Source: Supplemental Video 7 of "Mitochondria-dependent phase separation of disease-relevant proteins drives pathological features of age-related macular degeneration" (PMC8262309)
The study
The authors express human ApoE2, ApoE3 or ApoE4 in primary porcine RPE cultures, with or without the lipofuscin bisretinoid A2E, and ask how each isoform affects the cells, including their autophagy.

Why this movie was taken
It is one of a set of eight covering mock-transfected, ApoE2, ApoE3 and ApoE4 cells, each without and with A2E. This one is mCherry-ApoE4 without A2E. Green is GFP-LC3, which labels autophagosomes; no mCherry (red) signal is evident in the two frames seen. Live spinning disk microscopy, single panel. The first frame shows fluorescence only; the last has software-drawn green spheres (detected spots) and track lines coloured by time, violet early to red late. Whether the movie plays once or repeats with tracks added is not known. The printed clock reads 0:00:00 in the first frame and 0:07:42 in the last. Scale bar 7 µm.

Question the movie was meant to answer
How many LC3-labelled autophagosomes are there in an ApoE4-expressing cell without A2E, and how do they move (speed, track length, displacement)?

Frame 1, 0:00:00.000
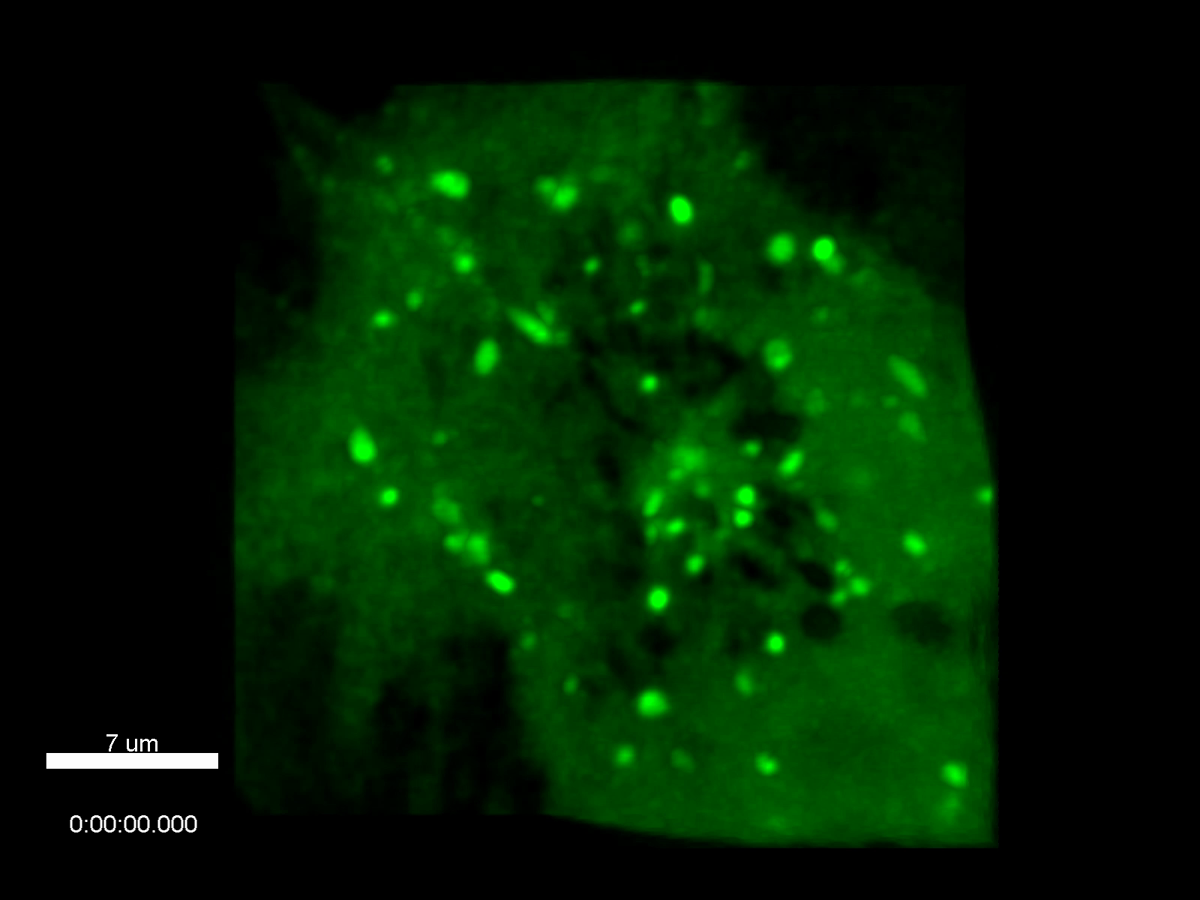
This retinal pigment epithelium cell carries GFP-LC3, which reports autophagy, the route by which it encloses worn-out components in double membranes and sends them to lysosomes. Unlipidated LC3 is soluble in the cytosol; when autophagy starts, LC3 is coupled to lipid on the growing membrane and concentrates there. In other cells, finished autophagosomes travel along microtubules, largely by dynein, toward lysosomes near the nucleus, where acid dims GFP after fusion. RPE depends on this clearance because it also digests photoreceptor outer segments for life. The experiment asks how many autophagosomes a cell expressing ApoE4 holds, and how they move, without the added stress of A2E.

The cell already holds a substantial autophagosome population: roughly 50 puncta, most about 0.5 to 1.5 µm across, stand out against abundant diffuse LC3. They are scattered through the cytoplasm, with a looser cluster among dark compartments that exclude LC3, possibly vacuoles, lipid droplets or pigment granules. A few elongated structures, up to about 2 µm, could be autophagosomes seen side-on, touching neighbours, or moving during exposure. Some puncta may be GFP-LC3 aggregates. One moment cannot separate rapid formation from slow clearance, and no mCherry signal confirms ApoE4 here.

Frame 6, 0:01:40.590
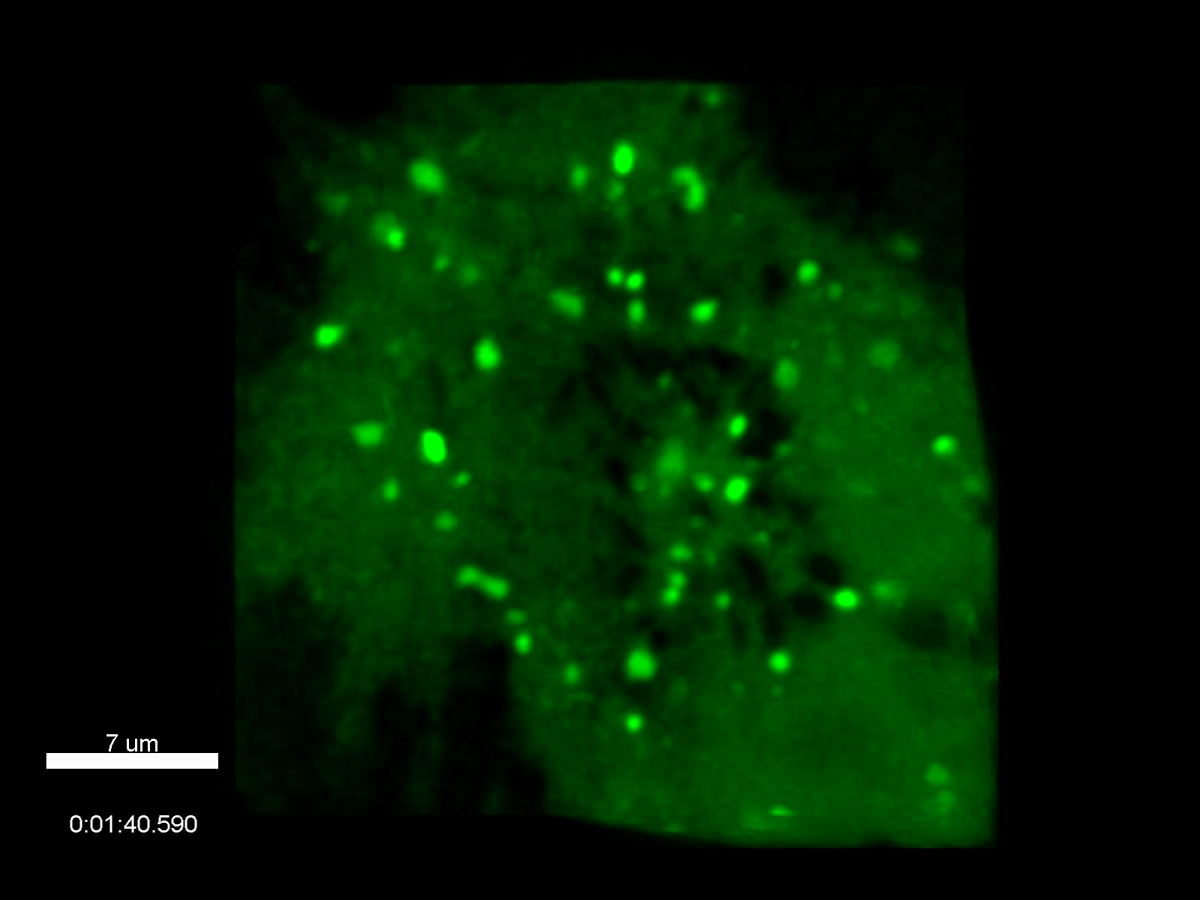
The cell keeps its LC3 pool roughly steady while rearranging it: about 45 puncta remain, in much changed positions. Most traceable ones wander up to 1 to 2 µm net, some barely at all, with no overall convergence on the central cluster. This probably reflects short, opposing dynein and kinesin runs, pauses and tethering. Faster runs could go unseen because successive views are 20 s apart.

One punctum on the side away from that cluster brightens nearly in place, from faint to among the brightest. It may be gaining LC3 as its membrane grows, fusing with another autophagosome, or drifting into focus. Within the cluster, two touching puncta become a single bright spot by about 1 min and stay that way, so fusion is possible, though overlap or separation in depth is not excluded. An elongated body there keeps its shape for about a minute, making motion blur unlikely for that one. Formation and clearance may be balanced, but stable numbers cannot establish flux.

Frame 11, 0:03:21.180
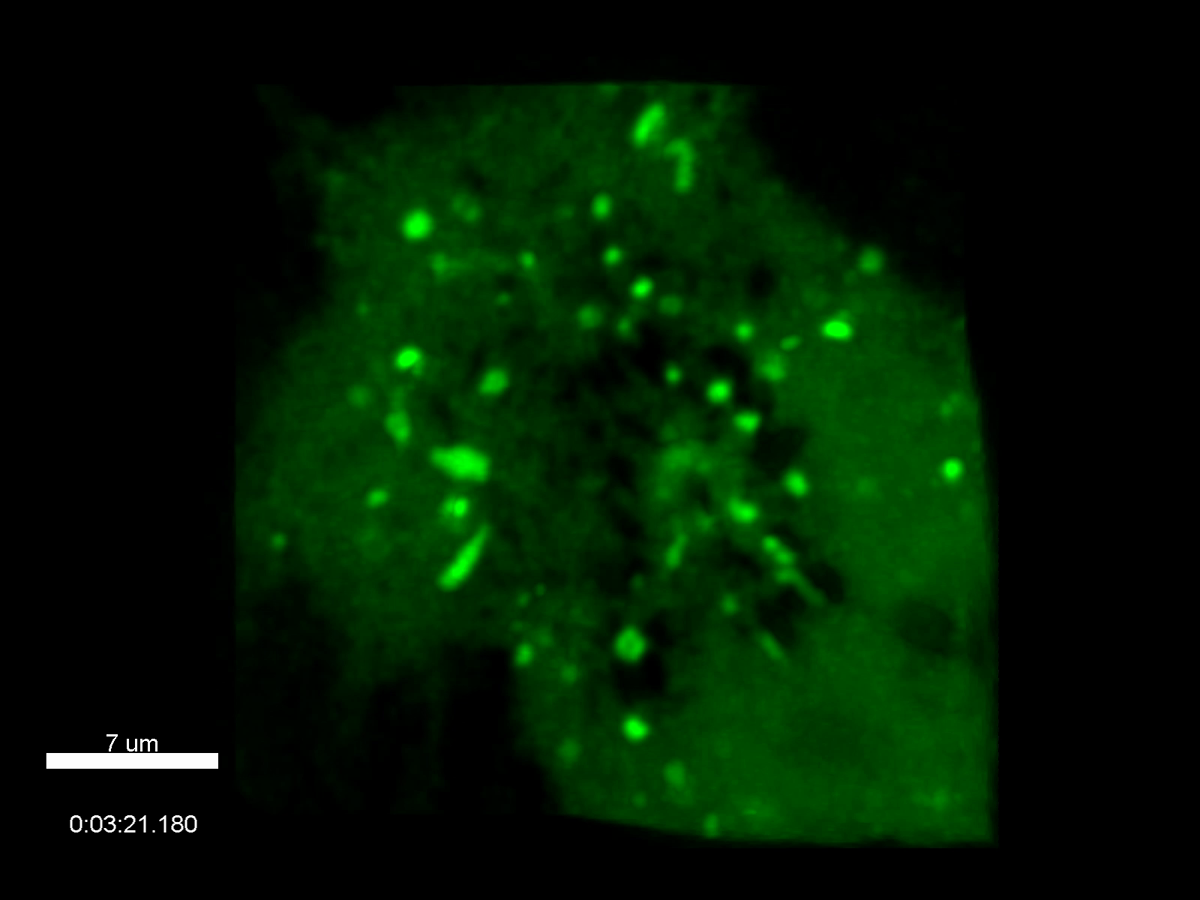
The cell keeps roughly the same autophagosome load, about 40 to 45 LC3 structures, but several are now changing shape. The bright body on the side away from the central cluster, probably the one that brightened earlier, broadens and then lengthens stepwise from about 1.4 to 2.4 µm while moving only 1 to 1.5 µm. Its membrane could be growing, merging with a neighbour or being pulled along microtubules; a flattened body turning side-on would look similar.

A nearby two-lobed body persists, then apparently swings round to become a rod about 2.5 µm long. Near the upper cell edge, a curved body straightens, then bends again, suggesting a flexible membrane tubule more than a rigid aggregate. Thin LC3-positive streaks also appear beside the dark compartments, perhaps membranes squeezed between or wrapping them. Most round puncta still shift only locally, without convergence on the cluster.

Between 2:41 and 3:01 diffuse LC3 also drops about 10% in most of the cell at once, which fits bleaching or a slight depth shift better than autophagy drawing on the pool.

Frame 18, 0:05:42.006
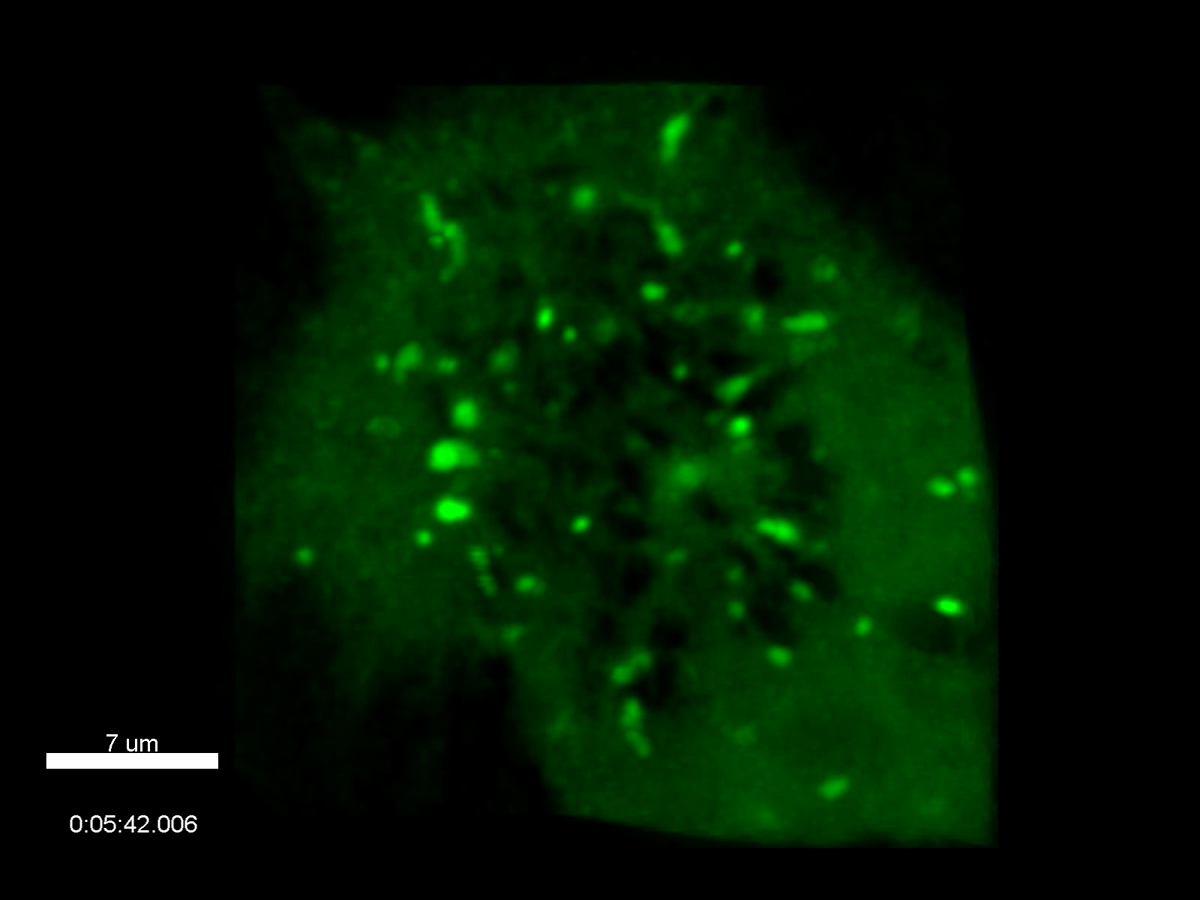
The cell keeps its load near 45 LC3 structures while more of them change from round to elongated. Toward the upper cell edge, one round body becomes a short rod, bends, and over about 2 min becomes a wavy, lobed body about 3 µm long. Others beside the dark compartments also lengthen or become two-lobed. Microtubule motors may be stretching flexible membranes, though flattened bodies turning or puncta lining up could look similar.

The 2.5 µm rod is gone within 20 s. Meanwhile the dim two-lobed spot at its tip becomes compact and bright, and another bright body appears about 5 µm away, inside the central zone's edge. The rod may have merged with the spot, or travelled at 0.25 µm/s or more, plausible for motor-driven transport; the sampling cannot decide. The new body does not stay: between 4:01 and 4:41 one that is probably the same moves about 3.3 µm back to the flank, stretches into a rod there, then rounds up by 5:01.

The large body that had been lengthening compacts, then keeps a bright head and dimmer tail while barely moving, so sustained membrane growth now looks less likely. Tethering could hold it there.

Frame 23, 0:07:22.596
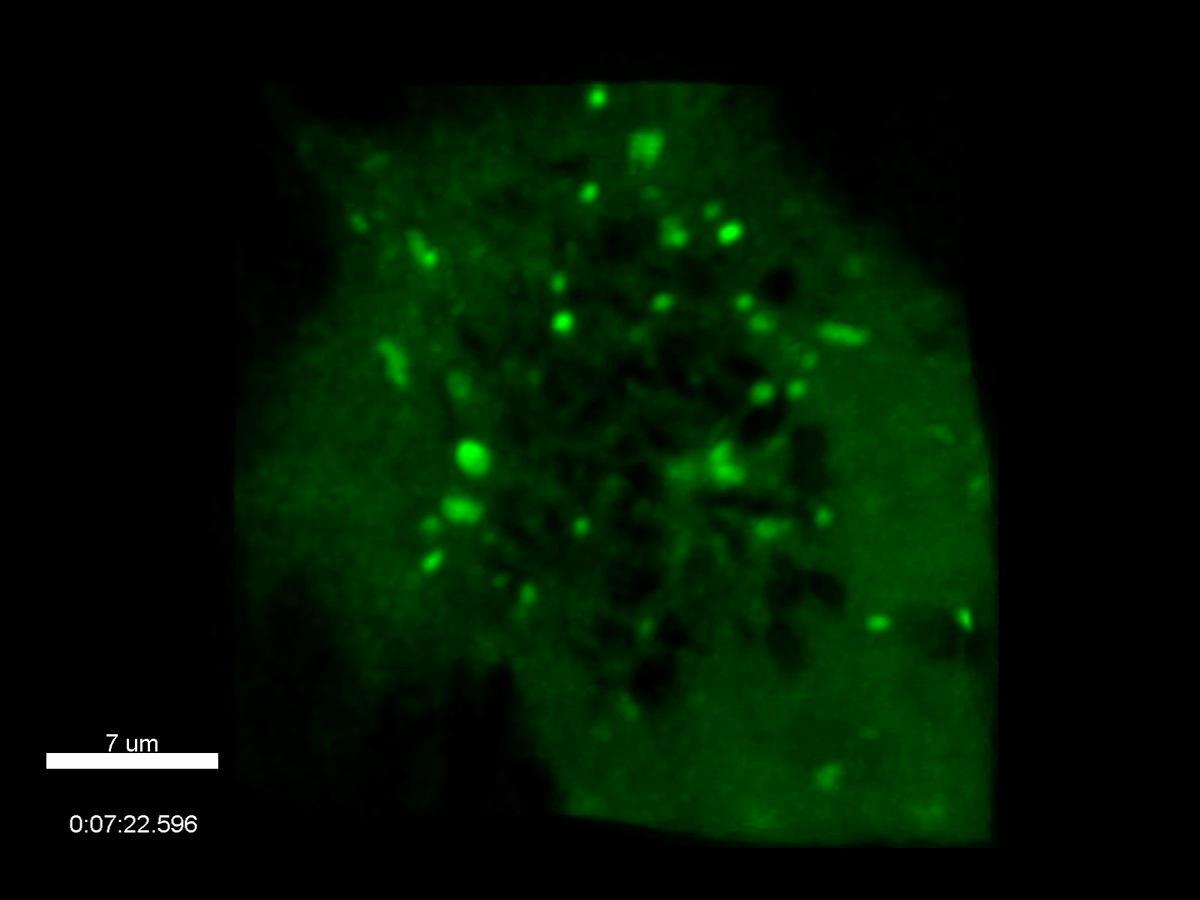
The cell now shows fewer LC3 structures, roughly 35 to 40, but much of this late fall may be dimming. Diffuse LC3 is about a third lower than at 0:00, and if the bodies dim in proportion, as in bleaching, many faint ones would slip from view without being cleared. The loss is uneven: the central zone has lost about half its diffuse signal and the right side about a quarter, while LC3-excluding compartments grow sharper and larger, so a depth shift probably adds to it. Around the lower dark compartments bodies fade over about a minute. Left of the central zone, a body that had held its place since the start sinks almost to the level of its surroundings by 6:42. Since it fades more than the cytosol around it, lysosomal quenching of its GFP is possible, as is a move out of depth.

The elongation was not a lasting maturation step. The wavy body straightens into a rod nearly 3 µm long within 20 s, then shortens to about 1.5 µm. The tethered body draws in its tail, rounds to about 1.3 µm and stays round. A rod near the right margin instead keeps its shape over about 1.5 µm, probably as cargo.

Beside the central LC3 haze, streaks fan out, then a bright body appears and persists. A small punctum closes on it, leaving a two-lobed body: docking is possible, fusion unproven.

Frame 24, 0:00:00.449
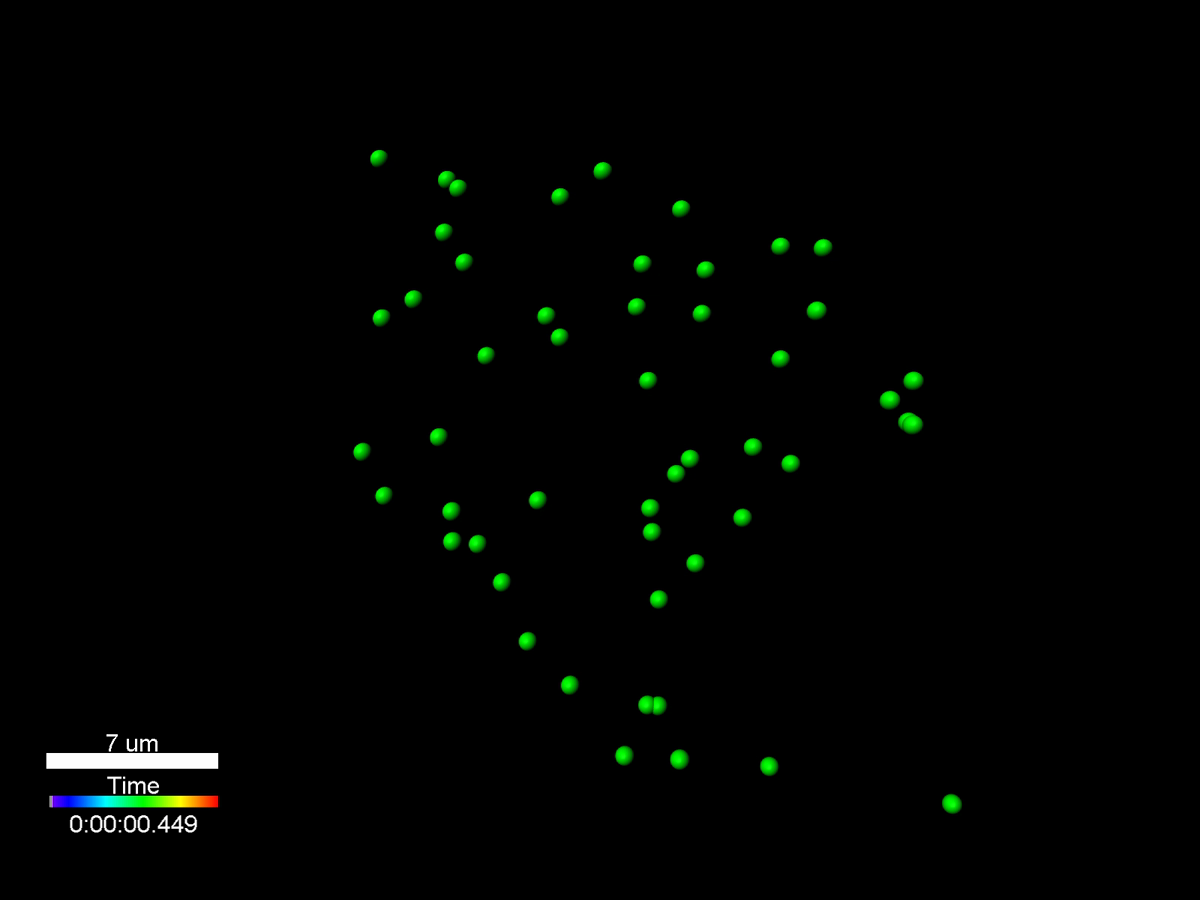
The cell has not rebuilt its autophagosomes. The clock has restarted, so the same recording is now being replayed as detected positions, and the difference from the previous view, with its 35 to 40 structures, is not 20 s of biology.

At the start, the cell holds about 51 detected LC3 structures, close to the earlier estimate of 50. They spread through much of the cytoplasm, with one small group near the right edge and no single dominant hub. This fits widespread formation or slow collection, but one moment cannot tell which.

Three pairs sit only about 0.3 to 0.6 µm apart. These could be docking autophagosomes, one elongated body detected twice, or organelles at different depths. Because each structure is now a similar sphere, the bending, tubulation and differences in LC3 content seen earlier are lost. Tracking should therefore measure transport, but a body changing shape in place could register as movement. No paths are drawn yet.

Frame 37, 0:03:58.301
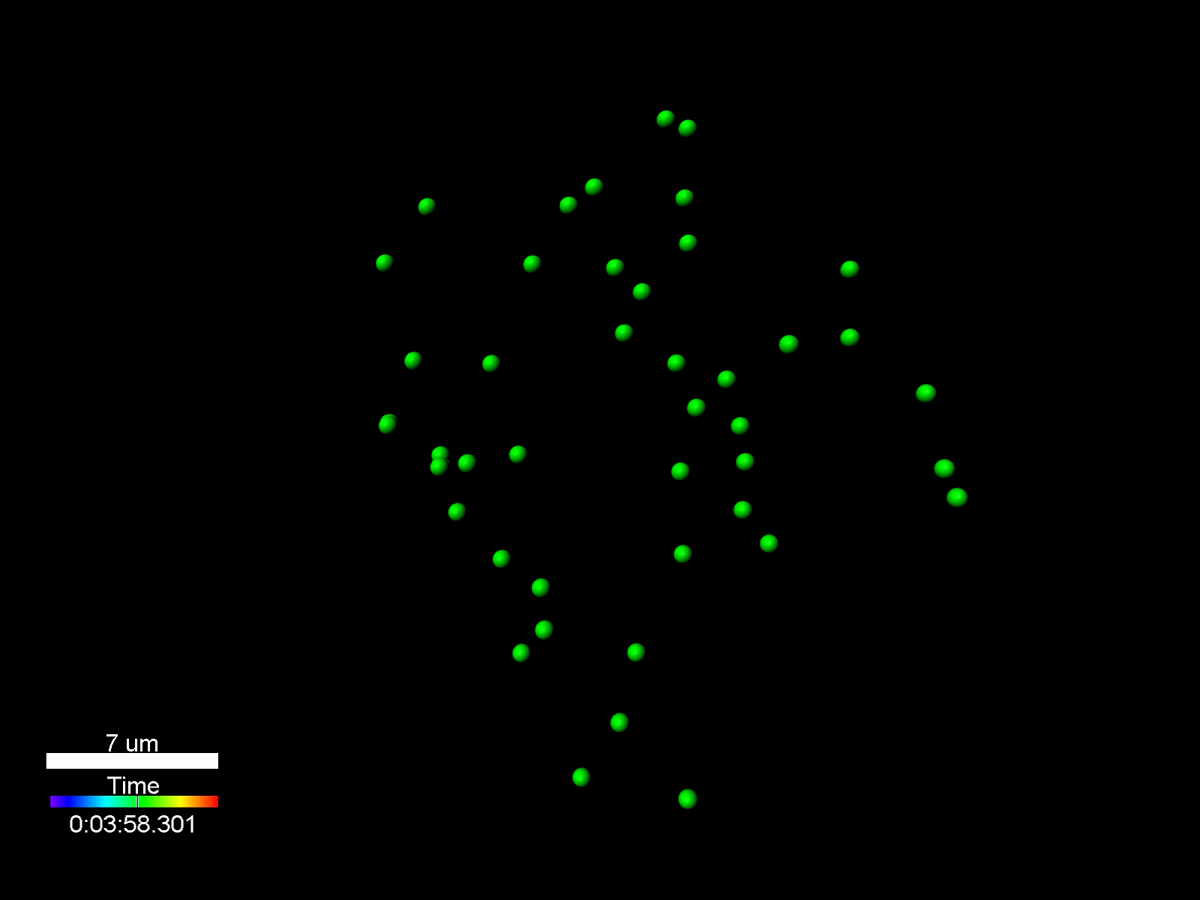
The cell's autophagosomes keep reshuffling within separate stretches of cytoplasm. Most stay out of a tall central zone about 4 µm wide, perhaps the nucleus, a large vacuole or granule-packed cytoplasm, and line up along its flanks. The exclusion is incomplete: one body sits inside the zone until about 0:55, shifting only about 0.7 µm, and another lies just within its left edge at 3:40 and 3:58.

Detections crowd the right flank between about 1:30 and 2:45, then spread into a looser chain. This is probably not autophagosomes arriving and leaving. The crowd lies where the fluorescence view shows a broad LC3 haze, so one lumpy mass is probably being detected several times, and detections thin out as LC3 dims although the haze itself persists.

Total detections rise from 51 to about 57 at 2:45, then fall to about 43. The haze accounts for several of the added ones, so this need not be a burst of formation and clearance. At 3:21 on the left flank, about five overlap in a row roughly 2 µm long, matching the lengthening body seen earlier at this time; by 3:58 the row is gone. Elongation is therefore not wholly lost in this view, but it can inflate counts. Dimming, depth changes and real turnover may also contribute.

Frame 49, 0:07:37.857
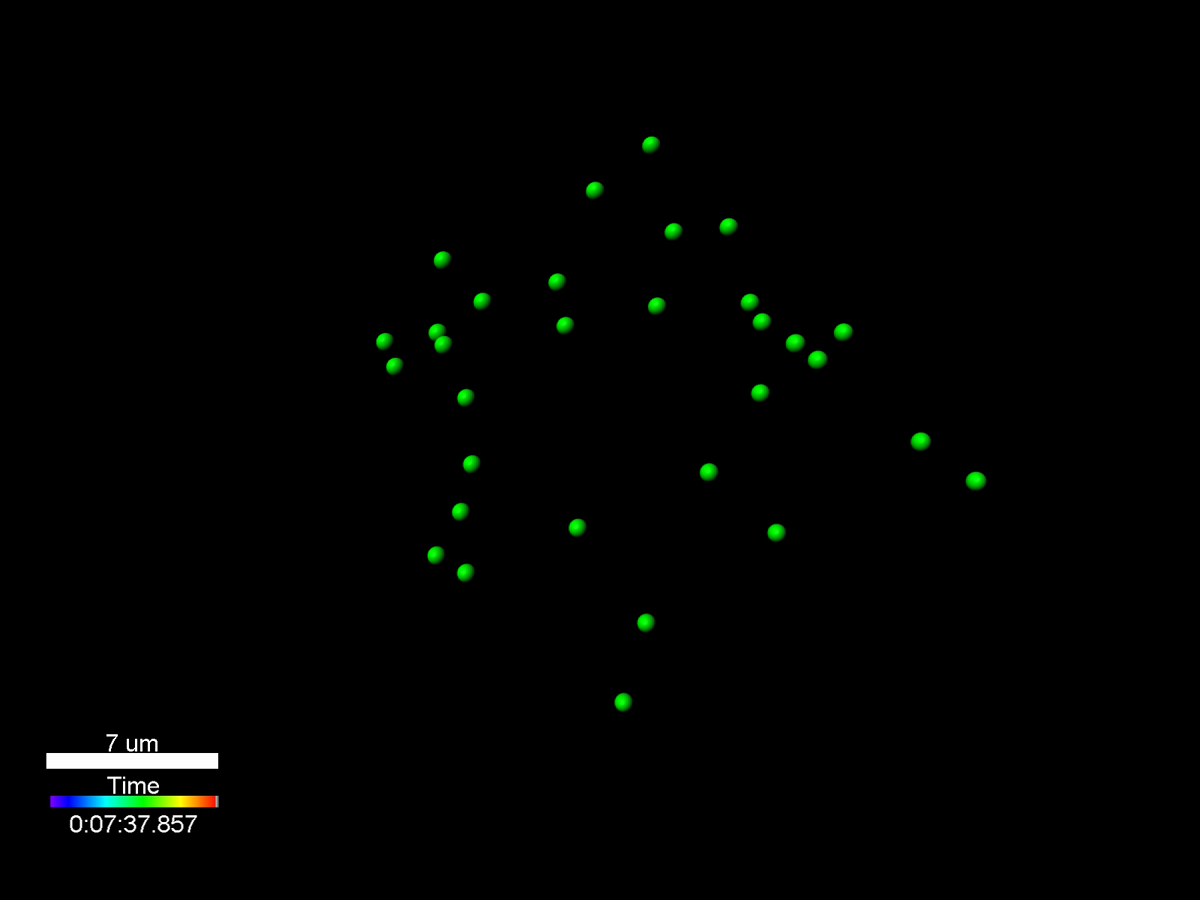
The cell keeps many autophagosomes nearly in place while its detected load falls from about 43 to 31. The fall is not a single step: detections fluctuate between about 36 and 42 until 5:48, dip to 33 at 6:24, return to about 41 at 6:42, then drop to 31. Much of this is shape and visibility. Near the upper left edge, five detections spanning about 2 µm at 5:48 become one at 6:06, matching the lobed body seen earlier that straightened into a rod. The recovery at 6:42 comes mainly from extra spots on the lower left flank and around the LC3 haze right of the central zone. Bodies that vanish and return this fast are more likely crossing a detection limit than being cleared and rebuilt.

By that haze, two to four detections mark the haze, a streak beside it and the two-lobed body that forms there, so they are not a stable trio of autophagosomes. Only one remains by 7:37, yet the fluorescence view still showed a bright LC3 body there at 7:22, so the drop need not mean LC3 was lost.

One body sits inside the central zone from 4:53 onward, shifting less than 1 µm, as if tethered; it may lie above or below a larger structure.

